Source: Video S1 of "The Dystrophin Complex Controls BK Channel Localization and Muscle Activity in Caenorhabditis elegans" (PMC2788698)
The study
The authors use C. elegans genetics to study the dystrophin-associated protein complex in muscle, the calcium- and voltage-dependent potassium (BK) channel SLO-1, and the L-type calcium channel EGL-19.

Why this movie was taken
To compare the movement of worms carrying gain-of-function (gf) mutations in one or both channel genes. egl-19(n2368gf) is thought to increase calcium entry into muscle; slo-1(ky399gf) raises the open probability of the potassium channel and slows its closing. Three groups are filmed together from above, in greyscale, with no fluorescent marker; the worms are the small dark curved lines. Each group is inside its own dark ring (the methods describe copper rings used as corrals): upper left, egl-19(gf); upper right, slo-1(gf); lower, the egl-19(gf);slo-1(gf) double mutant, with "double" handwritten beside it. About ten animals per genotype were tested. The movie lasts 20 s; no clock or scale bar is shown. There is no wild-type group.

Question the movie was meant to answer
How does crawling compare among the two single mutants and the double mutant?

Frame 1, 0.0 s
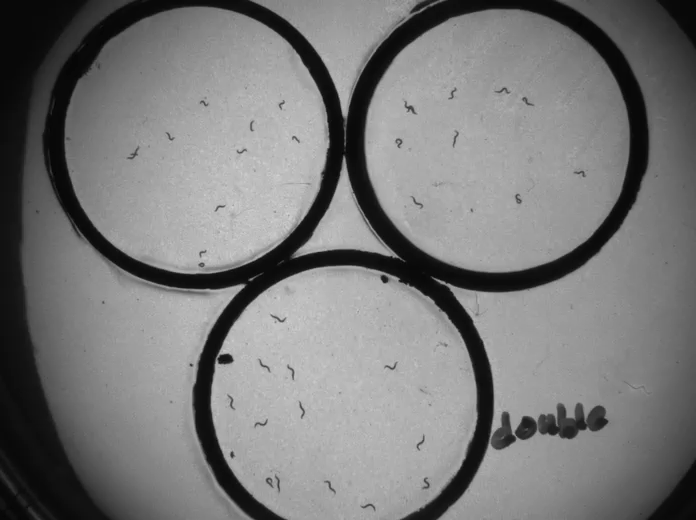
Crawling in these worms comes from body-wall muscle running in dorsal and ventral strips. Known physiology: acetylcholine from motor neurons excites muscle on one side while GABA relaxes the other, so bends travel along the body and push against the agar. In each muscle cell, EGL-19 admits the calcium that drives contraction; depolarization and calcium then open SLO-1, whose potassium efflux repolarizes the membrane. SLO-1 also limits transmitter release at motor nerve terminals, so its mutation could act in neurons as well as muscle.

The experiment asks what happens when this balance is pushed either way, or both at once. Excess calcium entry should favour over-contraction, and excess potassium efflux should damp excitation; the double mutant tests whether they offset each other.

At the start, all three groups hold bent postures. Many egl-19(gf) animals look short, consistent with raised muscle tone, though body size or age could contribute. The slo-1(gf) group includes tightly curled animals and others with uneven bends, while most double mutants are more extended, with smooth S-shaped bends suggesting dorsal and ventral muscle can contract in alternation. Posture alone cannot show whether those bends propagate, so crawling ability is still unknown, and no wild-type group sets the normal speed.

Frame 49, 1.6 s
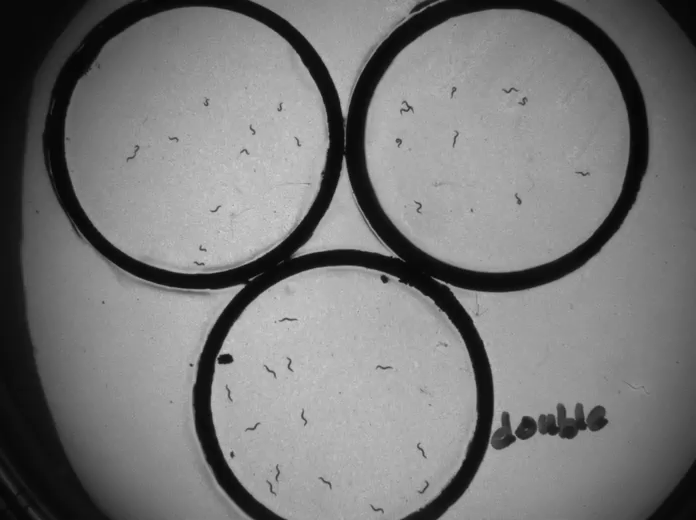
The double mutants are the most consistent crawlers so far: their dorsal and ventral muscles alternate well enough to turn bending into travel. Nearly every animal advances, typically by about a third of a body length and at most by just under half, with the bends shifting along the body, and one that began curled has opened into a wave.

The egl-19(gf) worms are not paralysed. Most reshape their bends, and a looped animal near the ring opens out, but they typically shift by only a quarter of their short body length, less than half the distance the double mutants cover. Their muscle can contract and relax, so the shortfall could come from a slower rhythm, weaker thrust, or simply the shorter stride of a short body.

The slo-1(gf) group is uneven: one worm advances clearly, two barely change, and others curl or uncurl nearly in place. Excess potassium efflux in muscle or motor neurons could weaken or disrupt the wave.

This fits the two mutations partly offsetting each other, but 1.6 s could still catch pauses or reversals.

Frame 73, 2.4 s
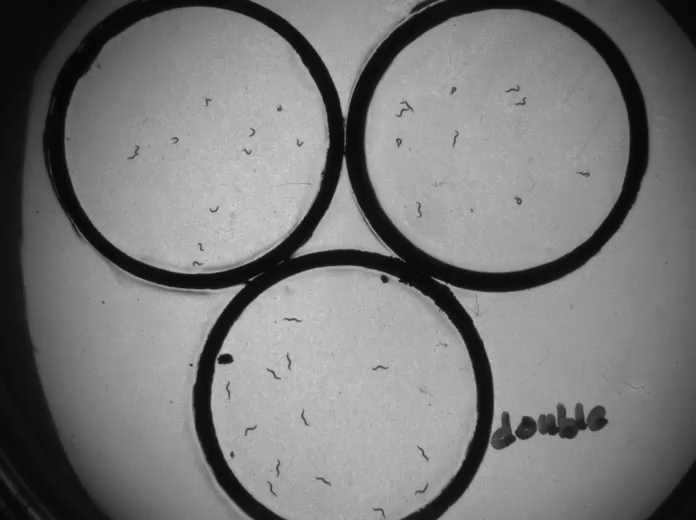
The double mutants keep turning dorsal-ventral alternation into travel: most advance along their own body line, the clearest by about a quarter of a body length in 0.8 s, while holding a shallow, regular wave. None visibly curls up, so the earlier progress was not a brief burst.

The egl-19(gf) animals stay active. Several go from S-shaped to a single C or U bend, and one near the ring folds into a compact knot. Such reshaping weakens the idea of muscle locked tense on both sides. In the animals that stay uncoiled, the bends shift along the body, so a C or U is probably one phase of a slow wave on a short body rather than one side contracting and staying contracted, though deliberate turns could look similar.

The slo-1(gf) group stays mixed: one worm moves ahead, another lengthens its wave, and one curled animal opens, but another winds into a loop and two barely change. Their muscle can clearly bend the body, so poor coordination, possibly neuronal, may matter as much as weak contraction.

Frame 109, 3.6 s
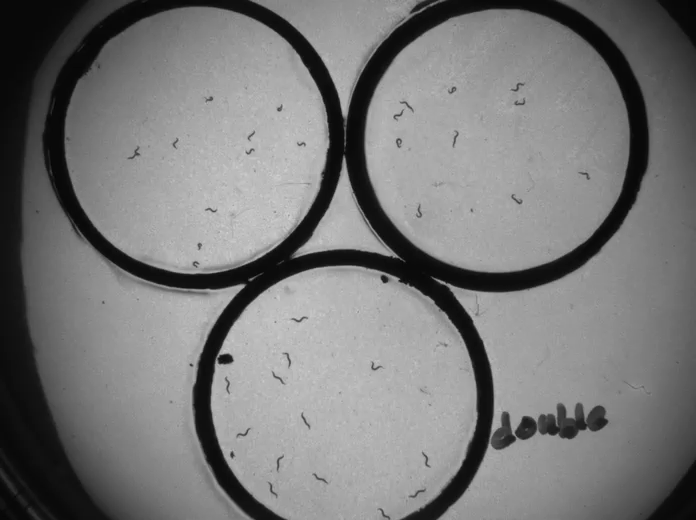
The egl-19(gf) muscle passes bends along the body, slowly. Several worms that were C- or U-shaped at 2.4 s now form an S or a flatter wave, as a wave on a body that fits few bends would do, while two near the lower edge of their ring coil more tightly. Most bodies remain close to where they were, shifting by about a fifth of their short length.

The double mutants continue to progress, the clearest by roughly a third of a body length with shallow bends. One hooks sharply at one end yet keeps advancing, so strong bending has not been abolished.

Among slo-1(gf) worms, two loops partly open and one animal shifts forward, but one straighter worm and one tight curl barely change. The uneven output persists, without separating neuronal from muscle causes.

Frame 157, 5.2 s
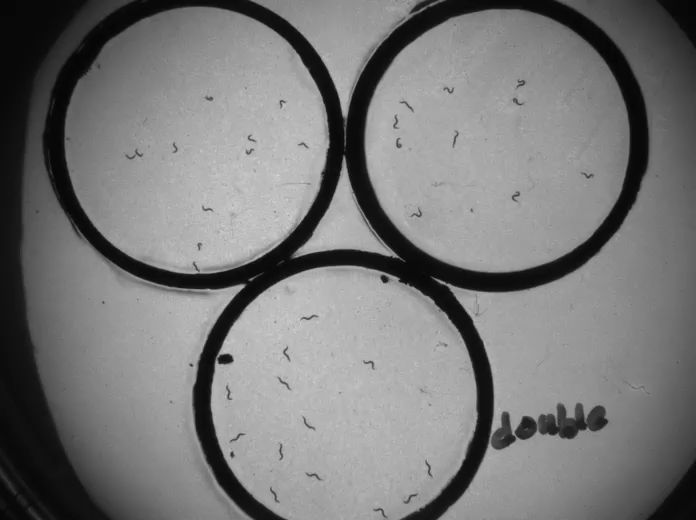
The double mutants keep turning dorsal-ventral alternation into travel: most advance by about a quarter to half a body length in 1.6 s. In the animal that hooked one end, the deep bend passes along the body as it moves on, so this was one strong cycle of its travelling wave rather than a pause. Another, beside the ring, backs up along its own body line by about a third of a length: the motor circuit can switch the direction of the wave.

The egl-19(gf) muscle also relaxes. One of the tight coils by the lower edge opens almost straight and a compact knot near the ring unfolds, while another worm balls up; most bodies stay near where they were. This argues further against lasting contracture.

The slo-1(gf) worms remain out of step with one another. One that has drawn clear of its neighbour crawls by over a third of its length with an ordered wave, and one loop opens into a wave, while two neighbours curl up and the straighter worm holds its posture. Excess potassium efflux may be damping excitation in some animals, whether in neurons or muscle.

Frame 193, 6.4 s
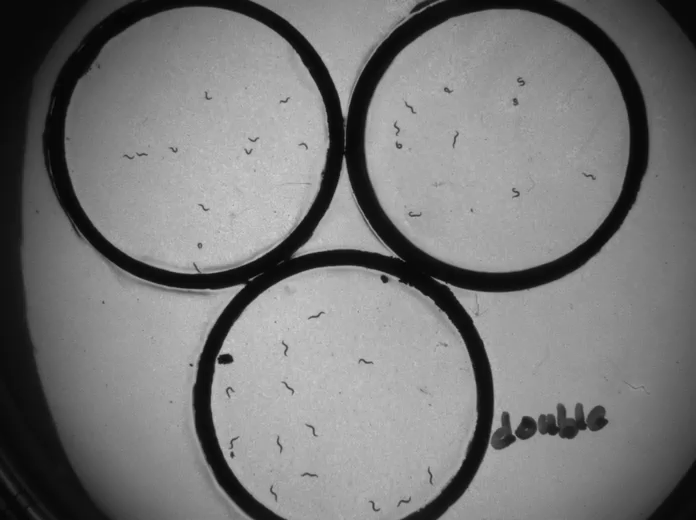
The double mutants' muscle is still passing alternating contraction along the body and getting travel from it: most animals advance by roughly a quarter to half a body length in 1.2 s. The animal that had backed up beside the ring now folds one end deeply while gaining almost no ground. Known from other work on worms, a reversal followed by a deep bend is the usual way to change heading, so it is probably turning away from the ring. A second, low in the ring, also gains almost nothing.

The egl-19(gf) animals again cycle between contraction and relaxation. The compact knot near the top opens into an L, two neighbours that had overlapped separate and flatten into shallower waves, and the coil near the lower edge closes into a ring.

In slo-1(gf), one worm carries a regular wave and advances by about a third of its length, and another flattens into a broad U, but another winds into a loop. The straighter worm keeps its place, yet its hooked end begins to unbend slowly, so its muscle is not completely inactive.

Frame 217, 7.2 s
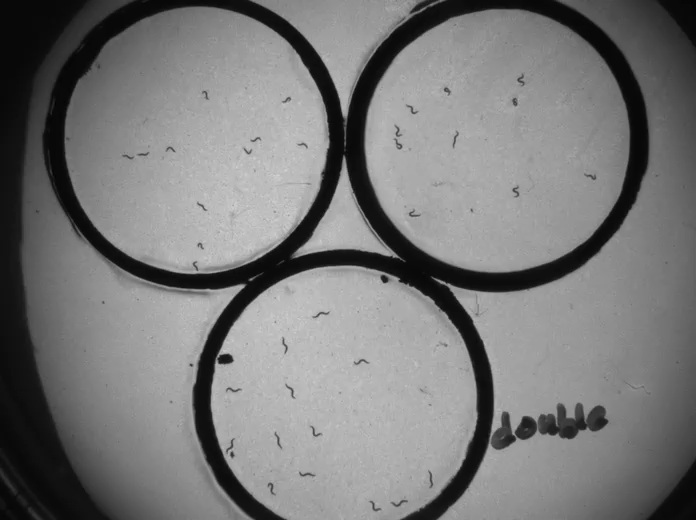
The double mutants' motor circuit can change heading and then return to crawling. The animal folded beside the ring opens over 0.8 s into a shallow wave pointing across its former body axis, completing a turn, so its deep bend could be released. Most others advance by about a fifth of a body length; one low in the ring barely moves, and another there starts folding one end.

The egl-19(gf) muscle alternates sides too: one worm flips its single main bend from one side to the other, the coil near the lower edge opens into a hook, and the nearly straight animal below it bends into an S. But their rhythm is slow. So far, bends cross mid-body at about 0.27 cycles per second, against about 0.47 in the double mutants. A slower wave on a shorter body could by itself explain much of the poor progress, without requiring less travel per bend; prolonged calcium entry slowing each relaxation is one possible cause.

Among slo-1(gf) worms, one loop loosens into a compact S while another stays curled. The straighter worm still gains no ground, but its hooked end keeps opening, which points to weak drive rather than total silence.

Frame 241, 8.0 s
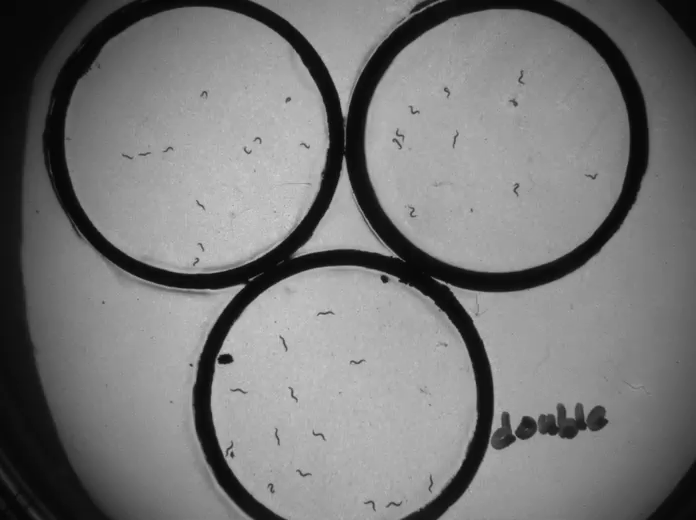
The double mutants sustain the propagating wave. Most slide about a fifth to a quarter of a body length in 0.8 s along their own body line, and in one central worm the crest-and-trough pattern shifts along the body as it advances, the expected signature of dorsal-ventral alternation becoming travel. A neighbour with an L-shaped bend relaxes into a shallow wave and moves off. The worm low in the ring stays hooked and nearly stationary, so output is not uniform.

The egl-19(gf) muscle keeps alternating: two adjacent worms deepen from shallow waves into opposite-facing arcs, another folds into a knot, and a hooked one opens. Displacements remain small, as a slow wave on short bodies would give.

In slo-1(gf), one S-shaped animal lengthens and shifts slightly, and a hooked one winds into a tighter S. Two neighbours draw together, so contact could now affect their shapes. One curl barely changes. The straighter worm stays in place while its end swings slowly out of its old hook, consistent with damped but not absent excitation, whether neuronal or muscular.

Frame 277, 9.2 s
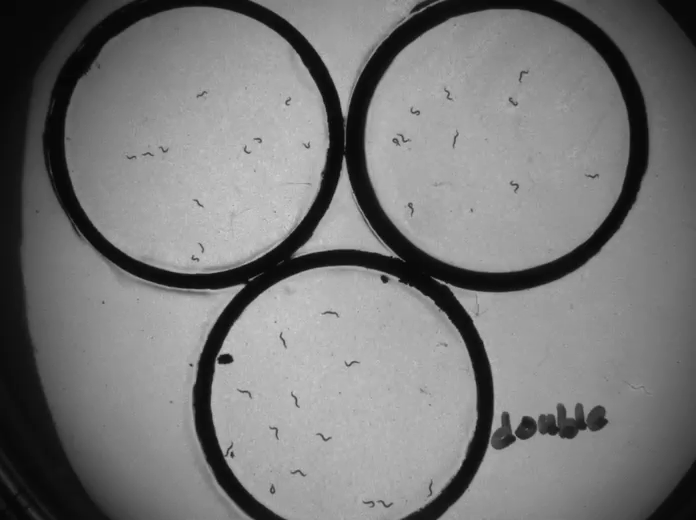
The double mutants still turn alternating dorsal and ventral contraction into steady travel, most gaining about a quarter to a third of a body length in 1.2 s. One near the bottom of the ring covers over two fifths of a length and closes on its neighbour. Deep bending also persists: one worm progressively folds an end into a hook, and the low, nearly stationary animal closes into a loop, as a sharp turn would require. The rescue of travel, if that is what this is, therefore leaves sharp turning possible and is not uniform.

The egl-19(gf) worms do make some headway. Three in a row each slip about a quarter to a third of their short body length; the absolute distance is still small. Elsewhere an arc flips into a shallow S and a knot opens, again showing relaxation, and one worm's travelling bends switch direction, so it starts to go back the way it came.

Among slo-1(gf) worms, one loop opens into a wave while another animal loops one end. The straighter worm gains no ground, consistent with damped excitation but not revealing its site.

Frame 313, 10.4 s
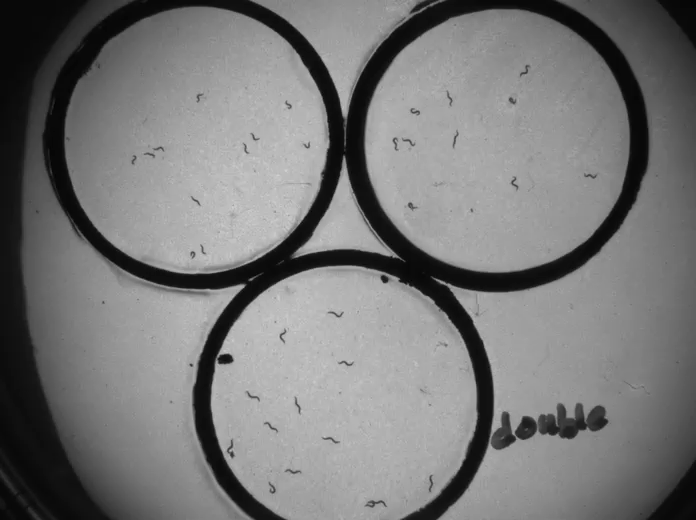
The double mutants again combine propulsion with releasable turns. The worm that was folding one end into a hook opens progressively into a regular wave on a new heading and moves off by about a third of a body length, so its muscle let go of a deep contraction within about a second. Most others advance by about a quarter to a third of a length, while one mainly sharpens its bend. Another, along the ring, begins to back up. The loop low in the ring opens only into a hook, and two worms near the bottom now overlap, so contact may affect their progress.

The egl-19(gf) muscle keeps alternating: a C-shaped animal becomes an S, while the low one curls up. Of the three in a row, one slides by about a third of its short length, one coils and one gains little.

In slo-1(gf), two worms advance and the touching neighbours separate as one flattens into a wave, but a looped animal winds tighter. The straighter worm still gains no ground, which fits damped excitation in some animals rather than uniform paralysis.

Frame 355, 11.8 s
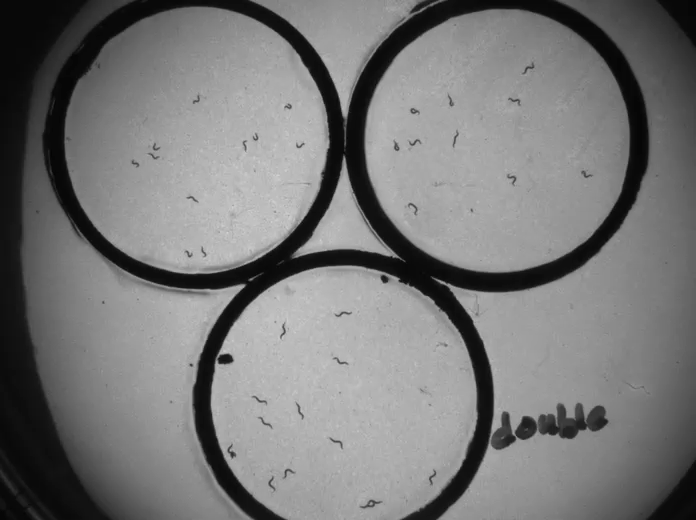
The double mutants keep converting alternating dorsal and ventral contraction into travel, most advancing by about a quarter to two fifths of a body length in 1.4 s. The long-hooked animal low in their ring finally opens into an S-shaped wave and begins to move back the way it had come, so its stall was a deep turn, not permanent contracture. Another backs away along the ring. One beside a dark speck hardly moves, and the overlapping pair stays together.

The egl-19(gf) muscle again relaxes and recontracts: the coil near the lower edge unfolds into a wave, while another animal closes into a U almost in place. One worm shifts by half its short body length, going back after an earlier advance, and several others by about a third.

In slo-1(gf), a tight loop opens into a wave within about half a second, and one worm advances by a third of its length. Three others wind up, one looping only one end. Such rapid, unsynchronized reshaping favours disrupted coordination over weakness alone, perhaps through motor neurons, whereas the straighter worm's continued stillness still fits damped excitation.

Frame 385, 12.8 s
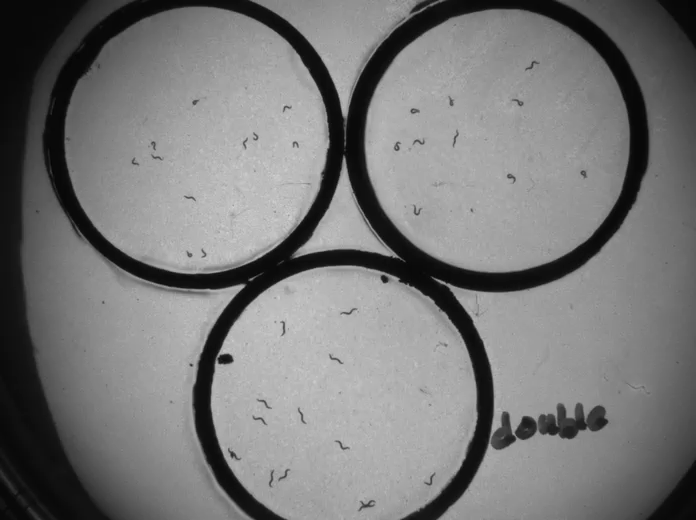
The double mutants still turn dorsal-ventral alternation into propulsion. Most gain about a quarter of a body length in 1.0 s, and two neighbours slide past each other in opposite directions, so this is each worm's own crawling rather than drift of the plate. Near the bottom of their ring, two animals advance with regular waves. The worm that had been backing up along the ring stops, bends, and sets off forward on a new line. The overlapping pair now crosses in an X and shifts only slightly, so contact may be limiting it.

The egl-19(gf) muscle again alternates sides with little net travel: one worm goes from a shallow bend to a U facing the other way, a loop opens into a wave, and the coil near the lower edge, open at 11.8 s, closes again. That reclosing within a second fits repeated deep contraction rather than contracture.

In slo-1(gf), three worms advance by about a fifth of their length, while two others progressively wind into loops and a one-ended loop begins to open. The straighter worm and one tight curl hold still, so damped or disordered excitation continues to vary between animals.

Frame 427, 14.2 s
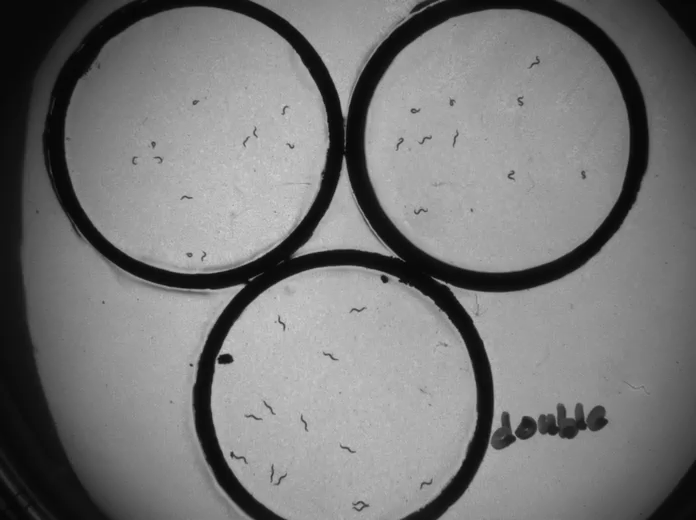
The slo-1(gf) muscle shows it can release deep bends: four looped or end-looped animals open into hooks or compact S shapes over 1.4 s, and a V-shaped one becomes a wave. One neighbour carries a regular wave along its body and advances by about a third of a length on a curved path, but the released loops gain little ground. Muscle in the group can therefore switch sides, and the weak point is more likely sustaining an ordered wave, perhaps through motor neurons. One tight curl and the straighter worm still hold their poses.

The double mutants keep that order, most advancing about a quarter to two fifths of a body length with shallow waves. The worm beside the ring, nearly stalled at 12.8 s, extends and pulls away. The crossed pair bows apart into a side-by-side arrangement and shifts together, while two other neighbours converge until they nearly touch.

The egl-19(gf) muscle again alternates with little travel: a U flattens into a shallow S, two C- or hook-shaped worms become waves, one wave deepens into an arc, and two others curl tightly.

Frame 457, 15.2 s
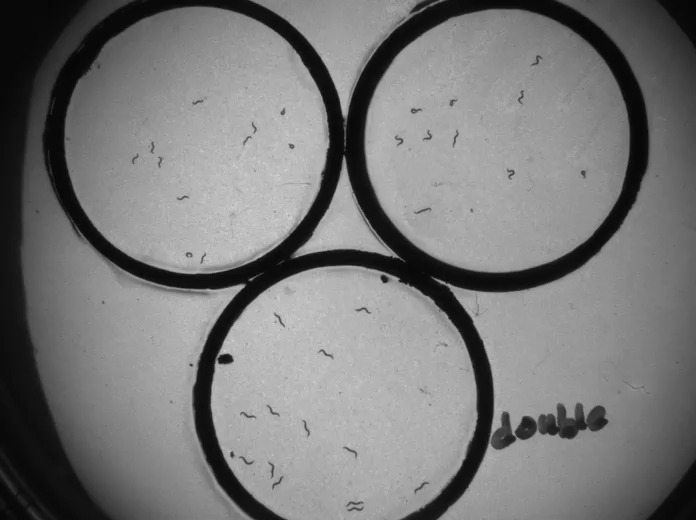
The double mutants' wave holds up even in contact: the former crossed pair goes from bowing in opposite directions to lying parallel with crests matched, while both shift about a quarter of a body length. Physical contact probably helps align their bends, and it no longer stalls them. The two neighbours that nearly met separate in opposite directions, and most others gain a quarter to a third of a length. The worm beside the ring leaves behind a dark speck that had merged with its end, so part of its earlier hooked appearance may not have been muscle bending.

The egl-19(gf) muscle again alternates almost in place. Two knots and two arcs become waves, while two other animals curl up.

In slo-1(gf), one wave flattens nearly straight and a compact S lengthens, but another S winds tight. The straighter worm and one curl still hold, so weak or disordered drive remains plausible, its site unresolved.

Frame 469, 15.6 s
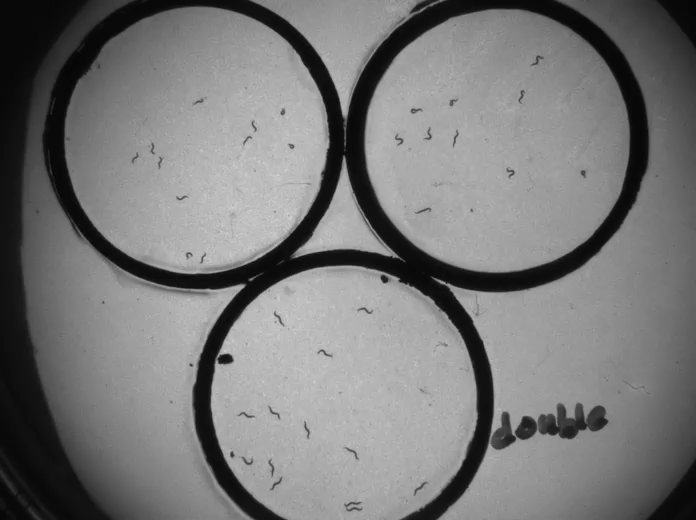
The double mutants keep up the same pace at finer time resolution. Over 0.4 s most gain only about a tenth of a body length, close to the quarter per second seen earlier, so their travel comes from a continuous wave rather than occasional lunges. Neighbours move in different directions along their own body lines, and the parallel pair at the bottom of the ring shifts together while staying aligned. The worm that left the speck beside the ring instead deepens one bend toward a U and barely advances. With the speck now separate, this is real muscle bending.

In egl-19(gf), the closed ring near the lower edge opens into a hook, another sign that its muscle can relax quickly, while most others change little.

In slo-1(gf), one compact S loosens and another animal tightens one end, both nearly in place. The straighter worm and the tight curl remain still. This interval is too short to separate a pause from impaired drive.

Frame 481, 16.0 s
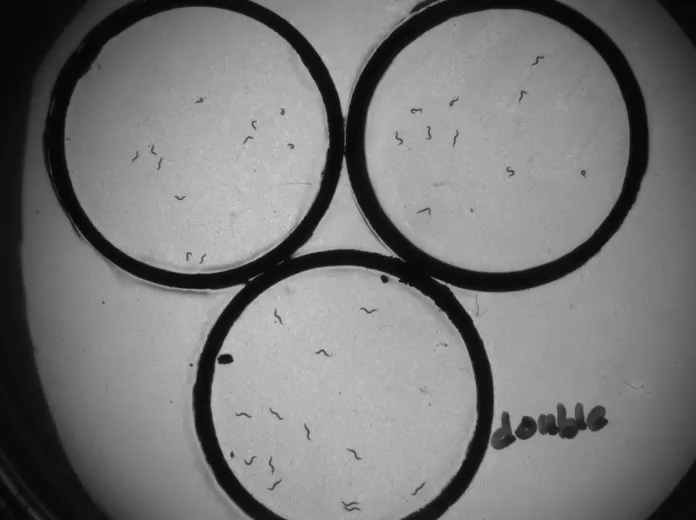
The slo-1(gf) muscle can rebuild a bend soon after losing it: the worm that flattened nearly straight by 15.2 s now folds into an angled bend over 0.4 s. Nearby, a one-ended loop opens into a low wave, and compact S shapes loosen or re-form. Most of this happens almost in place, so contraction and release both occur but rarely add up to travel; the exception is one worm whose regular, deep wave keeps carrying it along. The long-still straighter worm and the tight curl do not change, which continues to fit damped drive in some animals.

The egl-19(gf) muscle also alternates without much travel. One closed ring opens into an arc, an S becomes a hook and a shallow wave deepens into a U.

The double mutants shift by roughly a tenth of a body length, and in the uppermost crawlers the crests move along the body. The worm near the speck releases its U asymmetrically and edges away, so that stall was brief. The parallel pair still advances together.

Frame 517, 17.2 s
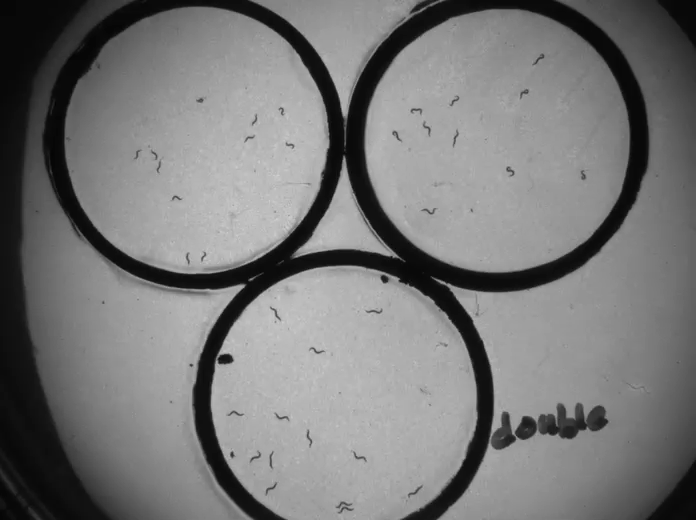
The slo-1(gf) muscle can still release a tight curl: one animal that had been balled up since about 15 s opens into a compact S late in this interval. It had also been partly open shortly before balling up, so this is repeated closing and opening rather than fixed contracture or paralysis, and excitation may be intermittent. The angled worm re-forms a wave and shifts slightly, and one regular crawler continues along its curved path, but three others wind up at one end, so most bending still yields little travel. Only the straighter worm continues to hold its pose.

The egl-19(gf) muscle also alternates. One worm flips its single main bend to the opposite side, two curled animals open into a hook and a wave, and the pair near the lower edge become arcs facing away from each other, all close to where they were.

The double mutants mostly gain a fifth to two fifths of a body length with shallow waves. The worm by the speck now crawls clear of it in an S toward its neighbour, and the parallel pair keeps moving together, its bends still closely matched. Ordered propagation in nearly every animal, rather than the ability to bend, continues to distinguish this group.

